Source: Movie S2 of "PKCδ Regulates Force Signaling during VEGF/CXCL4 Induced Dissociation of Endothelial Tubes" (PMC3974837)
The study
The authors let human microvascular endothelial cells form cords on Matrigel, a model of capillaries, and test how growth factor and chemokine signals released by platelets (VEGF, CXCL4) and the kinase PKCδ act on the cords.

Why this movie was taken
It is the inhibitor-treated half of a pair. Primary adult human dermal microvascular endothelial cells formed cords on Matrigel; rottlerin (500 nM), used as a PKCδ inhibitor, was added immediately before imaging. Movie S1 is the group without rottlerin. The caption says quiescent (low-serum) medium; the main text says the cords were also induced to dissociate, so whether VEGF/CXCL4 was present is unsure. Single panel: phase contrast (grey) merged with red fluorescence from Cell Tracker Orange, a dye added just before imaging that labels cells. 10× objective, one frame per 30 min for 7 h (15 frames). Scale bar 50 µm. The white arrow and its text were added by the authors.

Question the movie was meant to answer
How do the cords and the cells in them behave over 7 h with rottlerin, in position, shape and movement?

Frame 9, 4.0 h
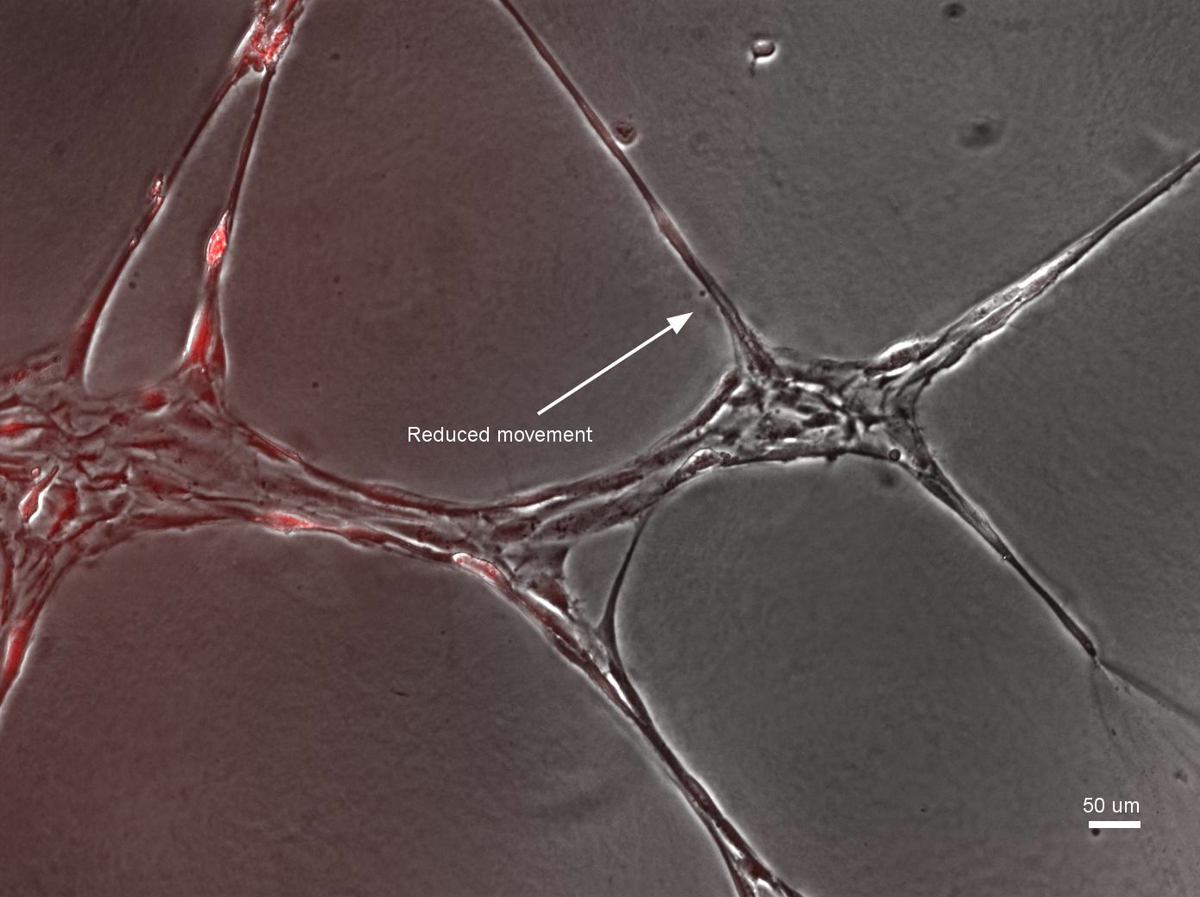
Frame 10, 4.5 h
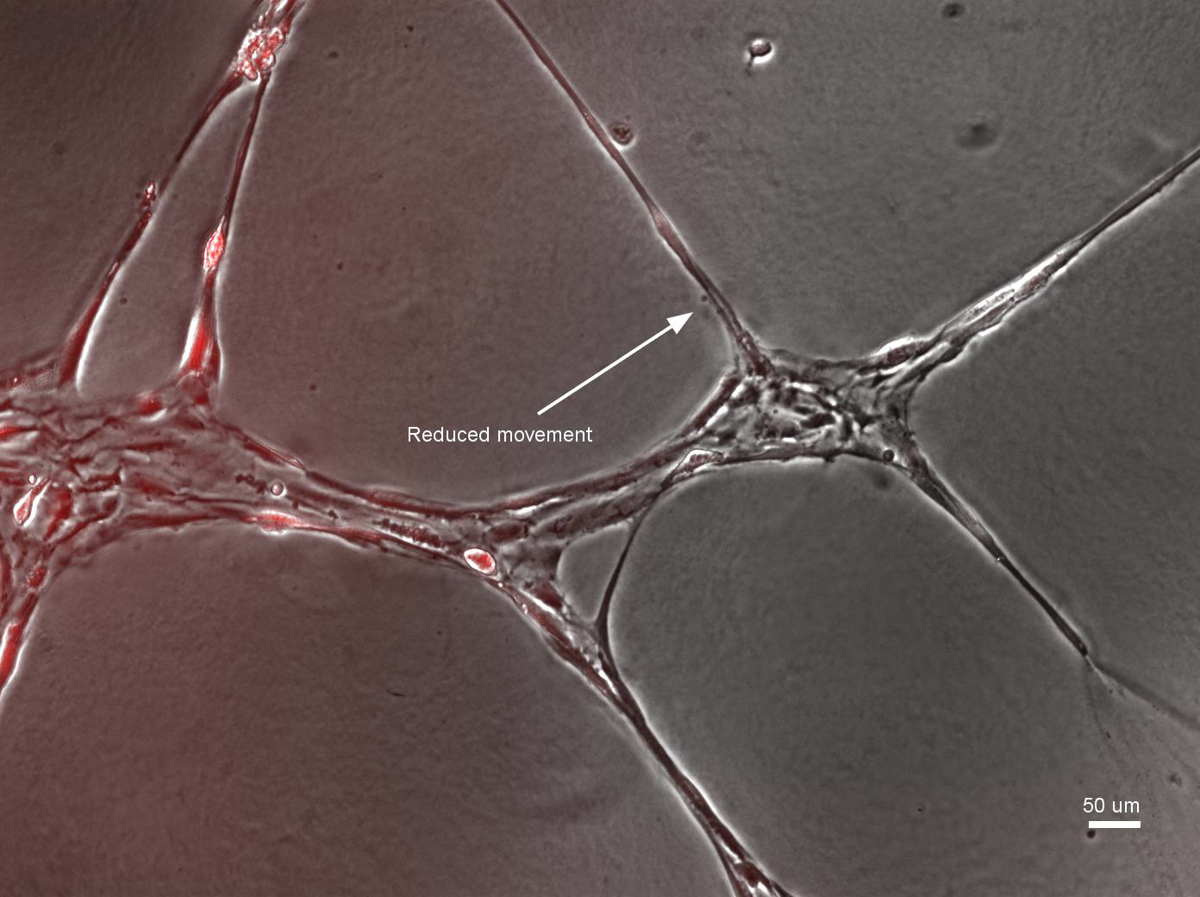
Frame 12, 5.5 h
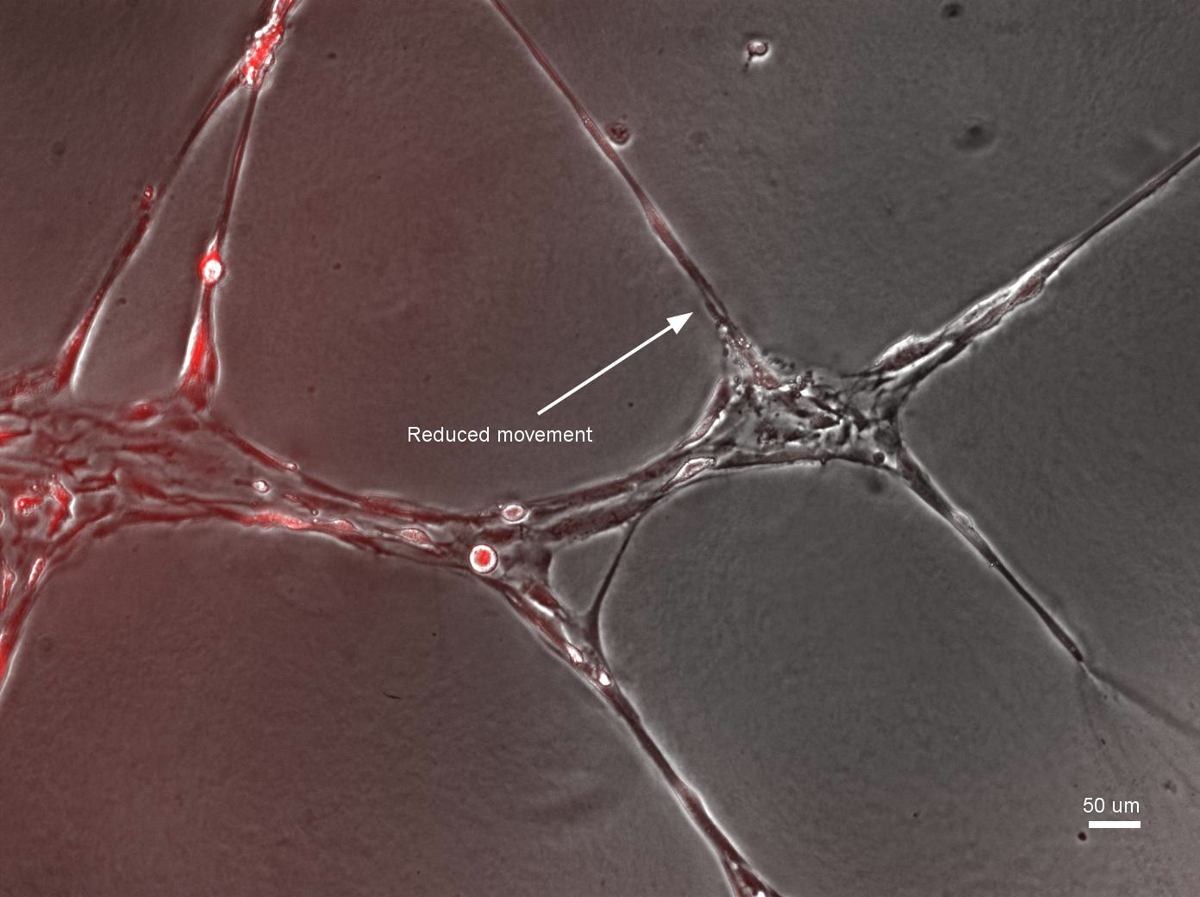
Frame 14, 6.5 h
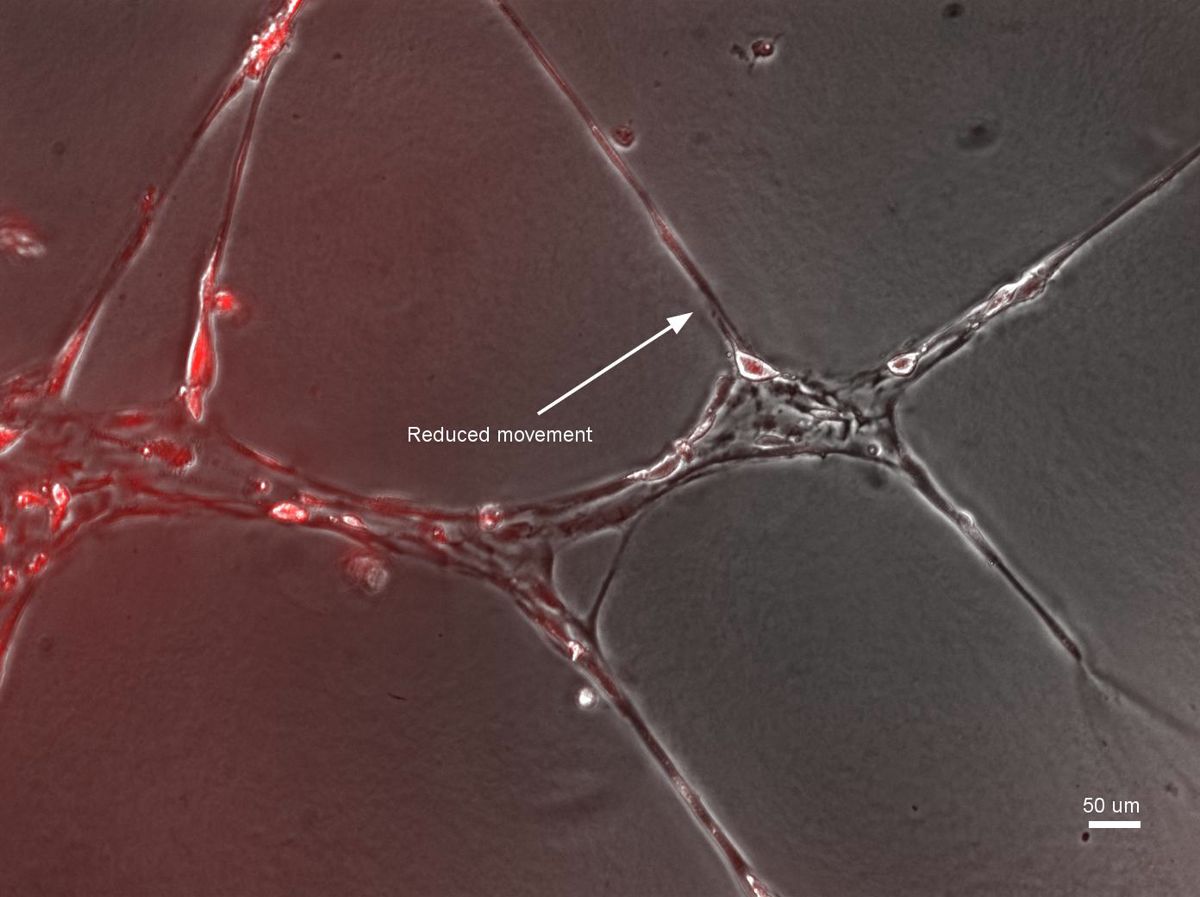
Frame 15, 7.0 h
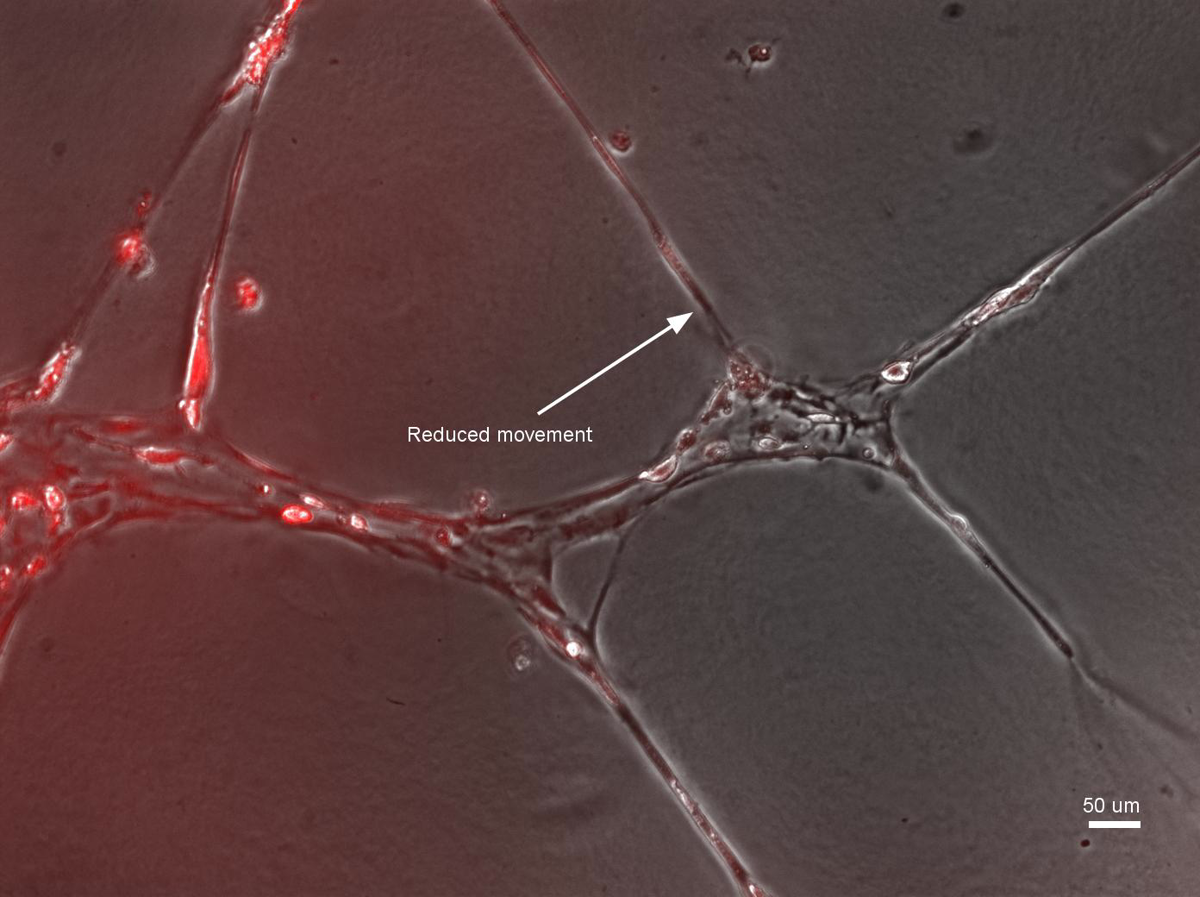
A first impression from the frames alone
Collapse has a repeated sequence: brief beading, a smooth compact pause, then sometimes renewed blebbing or rounding. Several cells go from beaded to smooth and compact within about one frame: the paired-cord cell at 3.5-4.0 h, bridge cells at 4.5-5.0 h and 6.0-6.5 h, and a cell inside the large junction at 6.5-7.0 h. The paired-cord cell roughens again at 4.5 h and is a sphere by 5.5 h. The cell at the arrowed cord's foot smooths at 6.5 h and blebs again at 7.0 h. Blebbing is generally driven by actomyosin pressure, so a smooth pause may mean that cortical contractility comes in bouts, with a window in which the cell could still recover. The notes report the pieces but do not explain the pause. Aliasing of continuous fast blebbing by 30 min sampling is possible, though it would not readily give the same order in several cells.

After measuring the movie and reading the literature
Dying cord cells bead, smooth over, then compact
In 15 of 17 cases followed in one movie, cells in capillary-like cords pass through a brief bumpy stage and then become smooth and compact, and none spreads out again, which fits the known order of cell death better than a pause from which cells recover.

The tests that would settle the cause, a death marker and imaging every few seconds, do not exist for this movie. What follows separates what is seen from what is inferred.

Seen: in the rottlerin movie, 15 of 17 followed cases pass from spread to beaded to smooth and compact, usually within one 30 min frame. The junction cell at (480,570) is the clearest: beaded at 3.5 h, a smooth rod at 4.0 h, a lens at 4.5 h, a sphere at 5.5 h, then gone from its place at 6.0 h with a blurred floating cell nearby. Neighbours stay unchanged, and no frames are repeated, so this is biological. Two cases break the order: a cluster at the top left stays beaded for five hours, and the outer paired-cord cell fragments. Cases were chosen for a visible beaded stage and scored by eye; an automatic bead count failed.

The pause with recovery is not supported. None of the 15 cells spreads again. The paired-cord cell keeps a smooth contour at 4.5-5.0 h; its interior roughens. Three of 15 are lumpy late, including the cell at the foot of the arrowed cord at 7.0 h, but these are blurred, detaching or shrivelling, as phase detail falls.

Inferred: cell death, most likely apoptosis. Six of 15 clearly end as spheres, afloat or shrivelled; the ends of most others are not seen. The nearest paper I opened describes cells that cease blebbing and are drastically shrunken, and ROCK1-driven myosin contraction is known in apoptotic blebbing. Neurons can recover from blebbing once stress is removed; nothing here shows it. What is new is only the setting.

The control also has beaded cells that become compact, starting earlier, but only about 7 of 14 clearly reach a smooth or spherical state; others stay rough or break up. So the drug is not needed, and the tidy sequence is not general. Movies S3 and S4 are too short to test it. The paper's one figure from these movies plots cord displacement; its text never mentions blebbing and suggests that round cells may carry tension. Figures 1, 2 and 5 were not opened.

One contrast deserves a proper test: beading lasts a median of one frame with rottlerin and three without (p=0.0003; p=0.003 with the odd cases). With one field each and unblinded scores, it is a lead only.

Verdict: the beaded-to-smooth order is real in this movie and ordinary; the recoverable pause is not supported.

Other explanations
1. Contractility in bouts with a recoverable pause (about 5%). For: 3 of 15 cells are lumpy late, the foot-of-cord cell most clearly. Against: 0 of 15 respread; the paired-cord 're-blebbing' is texture inside a smooth contour; late lumpiness goes with detachment, shrivelling or blur. Direct test (10-30 s imaging, myosin or RhoA reporter) cannot be run on this movie.
2. Aliasing of continuous fast blebbing (about 2%). Against: it would not give beaded-then-smooth in 15 of 17 cases. Fast imaging would be needed to exclude it.
3. Non-lethal rounding as a tension-bearing spheroid, the source paper's reading of round cells (about 5%). For: the authors saw round cells with active PKC-delta; 9 of 15 cells here have no clear terminal fate. Against: 6 of 15 become spheres, float off or shrivel.
4. Excess membrane folding into bleb-like bumps on rapid retraction, later resorbed, without death (about 8%; may also contribute within the death reading). For: beading appears as the cell retracts. Against: no recovery seen.
5. Focus or exposure artefact: cannot make the main sequence, since neighbours do not change; likely contributes to the apparent f15 rebound.

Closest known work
Nearest: PMC2363987 (opened, passages): medulloblastoma cells go from extensive blebbing to a stage where blebbing has ceased and cells are drastically shrunken. Same order; differs in cell type, trigger and no cords. What is left as new is only the setting (endothelial cords on Matrigel) and 30 min timing in one movie.
PMC8087448 (opened, passages): caspase-cleaved ROCK1 drives forceful contraction and blebbing of apoptotic fibroblasts, and cites myosin dependence. Possible machinery, not tested here.
PMC10329692 (opened, passages): neuronal cells recover from blebbing after the stress is removed. Shows reversibility is possible; no cell here recovers.
PMC7339229 (abstract only): blebbing in human endothelial cells through ROCK/MLC2 after microtubule drugs.
PMC4807848 (abstract only): bleb-like bumps store excess membrane when cells round quickly.

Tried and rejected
Bead count by LoG extrema: fails on visible positives. Automatic texture-burst detection: a pointer only, since it also picks up the scale bar and arrow text. Rebound blebbing as a regular step: 3 of 15 lumpy late, all confounded. Rottlerin as the cause of the sequence: rejected, because part of the control's cells show it too.

